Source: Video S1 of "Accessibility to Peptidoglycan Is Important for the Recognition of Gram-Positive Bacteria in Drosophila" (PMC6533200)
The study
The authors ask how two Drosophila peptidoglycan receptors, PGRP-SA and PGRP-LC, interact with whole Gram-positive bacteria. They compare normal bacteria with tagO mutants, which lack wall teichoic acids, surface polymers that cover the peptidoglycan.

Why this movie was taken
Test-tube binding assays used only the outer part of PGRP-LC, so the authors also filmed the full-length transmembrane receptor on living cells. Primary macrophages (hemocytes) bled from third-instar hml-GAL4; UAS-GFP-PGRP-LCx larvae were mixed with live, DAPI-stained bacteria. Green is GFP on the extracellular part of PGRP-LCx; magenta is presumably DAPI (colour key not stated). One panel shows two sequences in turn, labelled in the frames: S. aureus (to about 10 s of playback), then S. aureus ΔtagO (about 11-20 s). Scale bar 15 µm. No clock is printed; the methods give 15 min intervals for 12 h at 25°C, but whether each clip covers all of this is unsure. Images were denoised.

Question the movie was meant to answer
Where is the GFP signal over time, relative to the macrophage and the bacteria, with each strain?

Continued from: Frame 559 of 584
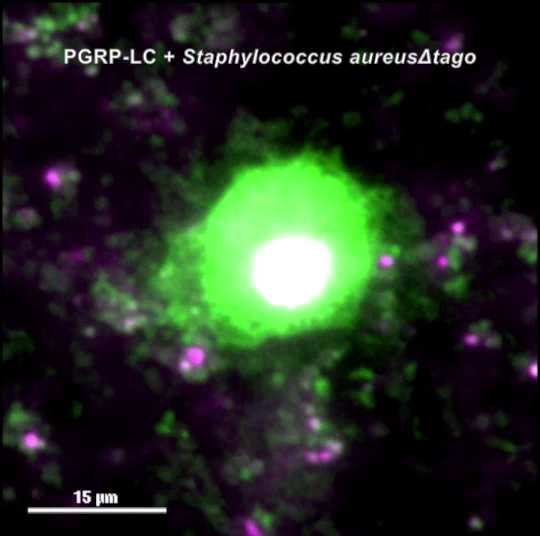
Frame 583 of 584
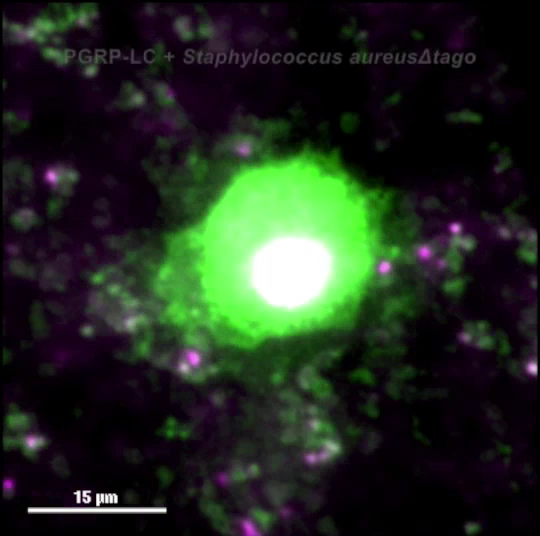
The dead macrophage stays passive while single ΔtagO bacteria keep arriving. Over about four visible steps, perhaps 60 min, its outline and DAPI-filled nucleus stay the same, and PGRP-LC remains mostly with the cell body and its ragged fringe.

A DAPI-bright coccus appears over the fringe in one step, then pales within about two more, without GFP building up around it. Dye loss or focus drift explains this paling better than receptor gathering. Another arrives about 6 µm from the cell body and stays DAPI-bright with little GFP. The coccus already at the margin shifts less than 1 µm, so sticking remains likely, though not necessarily through PGRP-LC.

Across the movie, PGRP-LC stays largely on the macrophage with either strain. The GFP spots and weaker GFP overlap among ΔtagO clumps, which outlasted the bacteria's DAPI and so are not bleed-through, are the best candidates for receptor at bacteria. Similar signal on distant bacteria leaves autofluorescence, shed membrane or free receptor open. With one dying cell per strain, a strain difference is not secure.

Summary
PGRP-LC sits in the macrophage's surface membrane, where its outer domain can contact peptidoglycan. GFP reports its location, not binding or signalling. Each sequence has 48 visible steps; at 15 min spacing this makes 12 h, as in the methods.

With normal *S. aureus*, a spread macrophage carries receptor over its lamella and at the rim of its domed cell body (frame 1). Surface signal becomes punctate by about 30 min and fades over 2-3 h (frames 11-65). At about 5 h (frame 119), DAPI suddenly fills the probable nucleus around a bright mass, suggesting death. GFP then brightens in the rounded body, while a thin peripheral arc persists.

With ΔtagO, a compact macrophage holds receptor in a bright mass. Large bacterial aggregates appear within 1 h (frame 311) and surround it by 2.5-4 h (frames 353-383). The cell rounds, and DAPI floods its nucleus at about 6.75 h (frame 454). Afterwards it stays passive while bacterial DAPI thins and GFP persists among bacteria (frame 583). No uptake is seen happening with either strain.

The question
The movie answers partly. It shows where most GFP lies: on the macrophage throughout, first over lamella and cell body, then in the rounded body with normal *S. aureus* (frames 1, 221), and in the central mass and later a ragged fringe with ΔtagO (frames 311, 383, 583). No continuous receptor rim or cup forms around either strain.

With ΔtagO, bacteria carry no GFP above their surroundings for the first 45 min. GFP then appears on the clumps, with discrete spots in the clump beside the cell from about 1.25-1.75 h (frames 323-335) and a lasting patch facing the cell. In the nearby aggregates this GFP stays level while DAPI roughly halves, so it is not DAPI bleed-through. DAPI-stained ΔtagO bacteria beside moesin-GFP macrophages, in the study's other movie, show none, which weakens autofluorescence too, although exposure and display may differ. Receptor or receptor-bearing membrane at the bacteria is therefore plausible. Distant clumps also carry GFP, so it need not reach them by direct contact. Normal *S. aureus* shows weaker, diffuse overlap, but its DAPI is also dimmer and its display differs. With one dying cell per strain, strain-dependent gathering is suggested, not established.

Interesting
1. Both macrophages take DAPI into the probable nucleus, at about 5 h with normal *S. aureus* and 6.75 h with ΔtagO. Membrane failure is likely, since moesin-GFP macrophages with ΔtagO fill their nuclei just after losing GFP. In those cells death began at about 1:15 h with normal bacteria and 4:30 h with ΔtagO. Bacteria without wall teichoic acid release toxins less well in other work (PMC9430763), so slower killing is possible, but two cells cannot show it. Saturation hides whether the second nucleus is condensed like the first. Test: film many cells with a membrane-impermeant dye and caspase reporter, with and without bacteria, DAPI or illumination.

2. GFP lies on ΔtagO bacteria away from the cell and outlasts their DAPI. Macrophages might shed receptor-bearing vesicles or fragments that stick to exposed peptidoglycan; the related receptor PGRP-SA binds *S. aureus* more as teichoic acid falls (PMC3228820). Confidence is low to moderate, since matched controls are missing. Test: add a second membrane marker, film GFP-free macrophages and bacteria alone at the same settings, and compare a PGRP-LC mutant unable to bind peptidoglycan.

3. ΔtagO aggregates surround the macrophage without visible engulfment, then thin out. Clumps may be too large to engulf, or the cell already impaired. Confidence is low; dye loss and drift confuse this. Test: use healthy cells, dispersed versus clumped bacteria, stable bacterial fluorescence and a pH-sensitive uptake label.

